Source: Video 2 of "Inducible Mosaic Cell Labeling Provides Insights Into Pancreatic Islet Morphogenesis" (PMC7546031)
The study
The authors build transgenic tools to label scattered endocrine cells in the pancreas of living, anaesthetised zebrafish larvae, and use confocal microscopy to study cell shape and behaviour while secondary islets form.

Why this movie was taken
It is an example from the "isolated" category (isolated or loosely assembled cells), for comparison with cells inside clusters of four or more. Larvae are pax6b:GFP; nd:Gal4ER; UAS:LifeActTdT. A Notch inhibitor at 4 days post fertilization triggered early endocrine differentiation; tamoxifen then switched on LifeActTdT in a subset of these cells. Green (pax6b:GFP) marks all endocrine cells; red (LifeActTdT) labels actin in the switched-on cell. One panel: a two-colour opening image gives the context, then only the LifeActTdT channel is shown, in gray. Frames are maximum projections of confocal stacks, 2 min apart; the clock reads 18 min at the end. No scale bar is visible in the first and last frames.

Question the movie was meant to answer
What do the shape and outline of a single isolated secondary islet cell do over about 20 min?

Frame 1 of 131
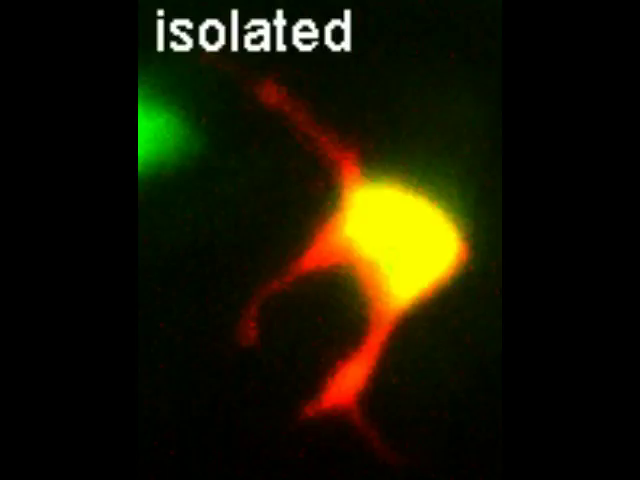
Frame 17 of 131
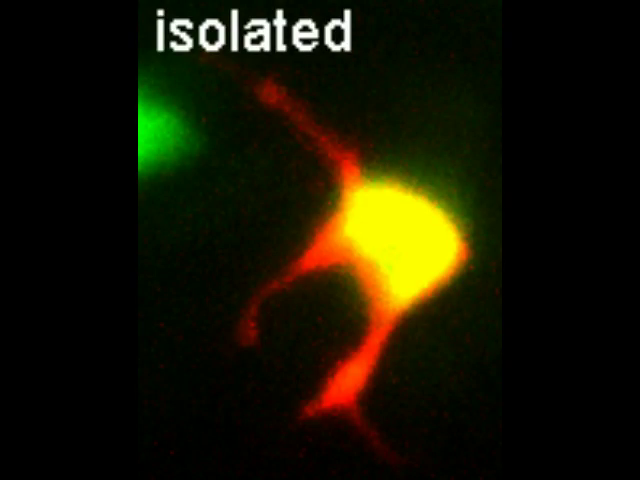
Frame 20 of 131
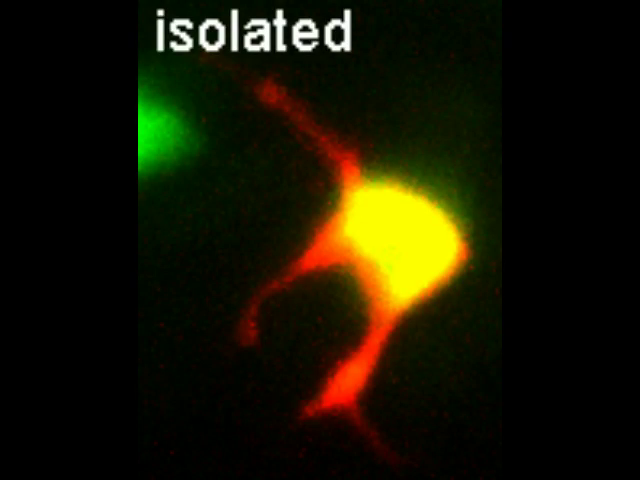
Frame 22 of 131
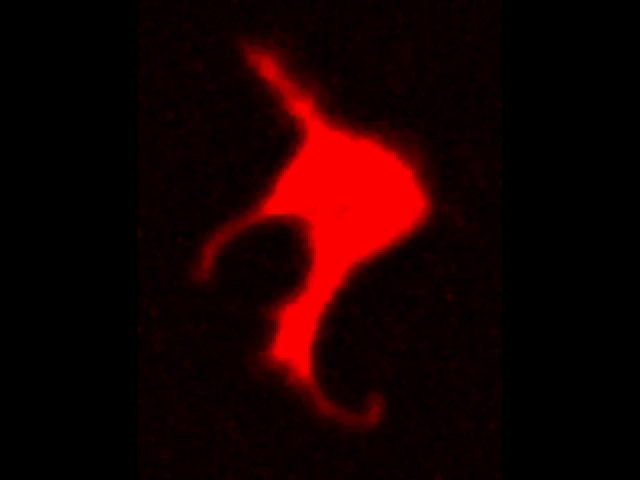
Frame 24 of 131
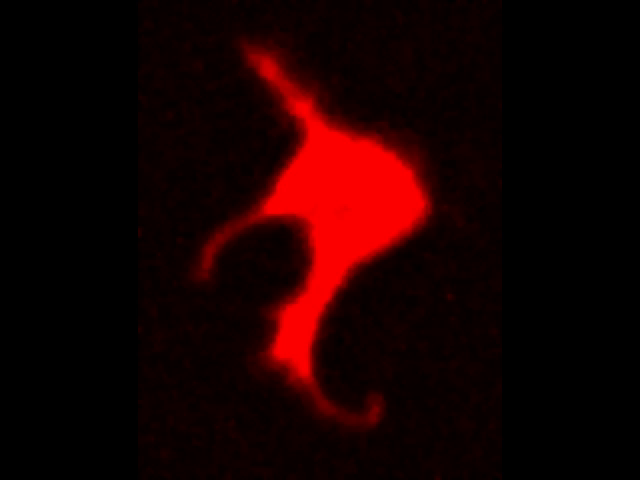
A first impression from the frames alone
Two arms seem to embrace a round, unlabelled object, and the bay later closes. Seen: in the opening image and at 0-2 min the gap between these arms has a smooth, almost circular border, and the curved arm bends around it. At 8-10 min the forked arm sweeps beneath it, so the arms enclose more of it. From 12 min the arms straighten, and by 18 min the bay is a narrow notch with a bulge from the curved arm's underside pushing into it. Inference: the arms may be moulded around an unlabelled structure, such as an acinar cell, a duct cell or a small vessel, and the cell then fills the space as contact is lost or the object moves. The notes treat the arms as free protrusions; this would make them partly contact-guided. Alternative: a circular concave edge is also the expected shape of a contractile cortex strung between two arms, with nothing in the gap.

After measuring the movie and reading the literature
Shrinking gap between two islet cell arms
In one film, a lone pancreatic islet cell in a living fish larva holds two arms around a rounded gap about 4 µm wide and partly fills it over 18 minutes, but the film cannot show whether anything lies in the gap.

First, what cannot be tested. Whether two arms of this islet cell hug a hidden object needs a marker for the neighbouring tissue, or single optical sections. The time-lapse recorded only the red channel and was projected through depth. Cause is therefore open.

Seen, in one cell. At 0-2 min the gap between the arms has an inner border that fits a circle of radius 41-45 px, with misfit of 4-9.5%. From the scale bar of Figure 8B I estimate a gap about 4 µm across. It then partly fills, unsteadily. The largest circle that fits is 40 px at 2 min, 31 at 6, 38 at 10 and 28 at 18, when the cell covers 35% of the original disc. Brightness changes up to 6 min may add to the first dip; from 6 min the bright area is nearly level, so the second is mostly real.

Two details fail. The arms do not enclose more at 8-10 min: the mouth widens from 87 px at 2 min to 103-127. And a rounded edge is no sign of an object: 34 fits to this cell's other hollows have a median misfit of 1.8%, against 12% for the gap. Its depth does stand out, and its centre moves little. Both count against my reading.

The other movies help. Deep bays occur in 2 of 3. In S5 green neighbours fill the bay; its radius stays at 72-79 px at 14 of 15 time points, and at most 3% of its disc is invaded. So one clustered cell does lie around a neighbour, steadily. In S3, the other isolated cell, the bay's open part is dark in green; it shrinks from 58 to 37 px by 16 min and reopens to 54 by 26 min. Shrinking and reopening thus occur in both isolated-cell movies, 2 of 2, which makes the finding ordinary. Hooks form elsewhere too: the lower arm of the S2 cell has one at 0 min that is gone by 2 min.

Inferred. Ordinary remodelling of arms in crowded, yielding tissue is most likely, at about 60%. Moulding on a soft duct, acinar or vessel neighbour remains possible at about 30%, because the source paper shows such tissues pressed against islet cells and protrusions contacting ducts. A rigid, fixed object in the same plane is unlikely. A simple contractile arc, as in cultured cells, fits the depth poorly.

The nearest paper is the source itself. Figures 7A and 8B show this cell; its curved arm is marked stable, and the passages read do not discuss the gap. What is left as new is a measurement of one gap.

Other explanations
1) Arms moulded on an unlabelled neighbour (duct process, part of an acinar cell, small vessel) that deforms or moves: about 30%. FOR: in 1 of 1 movie with green filling the bay (S5: 86-184 inside, 3-4 outside), the bay stays at fitted radius 72-79 px at 14 of 15 time points (88 at 2 min), with at most 3% of its disc invaded. So these cells can lie around a neighbour. The paper shows tight apposition to exocrine and duct tissue and protrusions contacting duct cells. AGAINST: no object is seen; S2's bay is invaded, unlike S5's; a soft or moving object is not excluded. S5 is one clustered cell, so it cannot give a rule.
2) An endocrine neighbour in the bay: under 5%. Opening image only: low haze (10-14 of 255; 13-20 on the other flank), no body.
3) A purely contractile arc as sole cause: about 5%. Misfit is 12% against about 2% in cultured-cell arcs; depth equals or exceeds the mouth at 7 of 10 time points; R against mouth width r = 0.33. That r is positive, as the model predicts, but weak with 10 points.
4) Projection or display artefact as the whole effect: about 5%. Gain drift covers some early narrowing; the less saturated Figure 8B shows the same sequence. Arms at different depths remain possible.

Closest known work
Nearest: PMC7546031 (source, opened). Same cell and frames; stable and dynamic protrusions, tissue apposition, protrusion-duct contact. Left as new: only the measured size, invasion and reopening of this bay (one cell).
PMC5818004 (opened, passages): changing protrusions and connections between zebrafish secondary islet cells; the passages read do not describe wrapping round unlabelled tissue.
PMC8391736 (opened, passages): cultured U2OS cells form near-circular invaginated arcs by tension with nothing in the gap, error about 2%. Differs: patterned culture, larger radii (order 10 µm).
PMC10497540 (opened, passages): protrusions coil around fibres and Schwann cells around axons; not islet cells.
PMC5662575, PMC6697679: abstracts only, not opened; protrusion-level contact guidance in culture, and delta-cell filopodia.

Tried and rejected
Threshold 100-150 masks at 0 min cut off the faint curved arm, so 60 was used with 100 as check. Ray-casting areas included pockets on other sides and were discarded. Gain-boosted views show no outline in the gap, but no channel labels non-endocrine tissue, so this excludes nothing. Radius against mouth width was weak for the bay (r = 0.33) and other concavities (r = 0.21). The circle fit to the curved arm's skeleton did not converge usefully. Mask registration returned zero shift throughout on a coarse grid; raw positions were used. My first reading that S3's bay holds a labelled neighbour was wrong: green lies along its inner edge only. My first description of closure as one fall between 10 and 12 min omitted the earlier dip at 6 min.

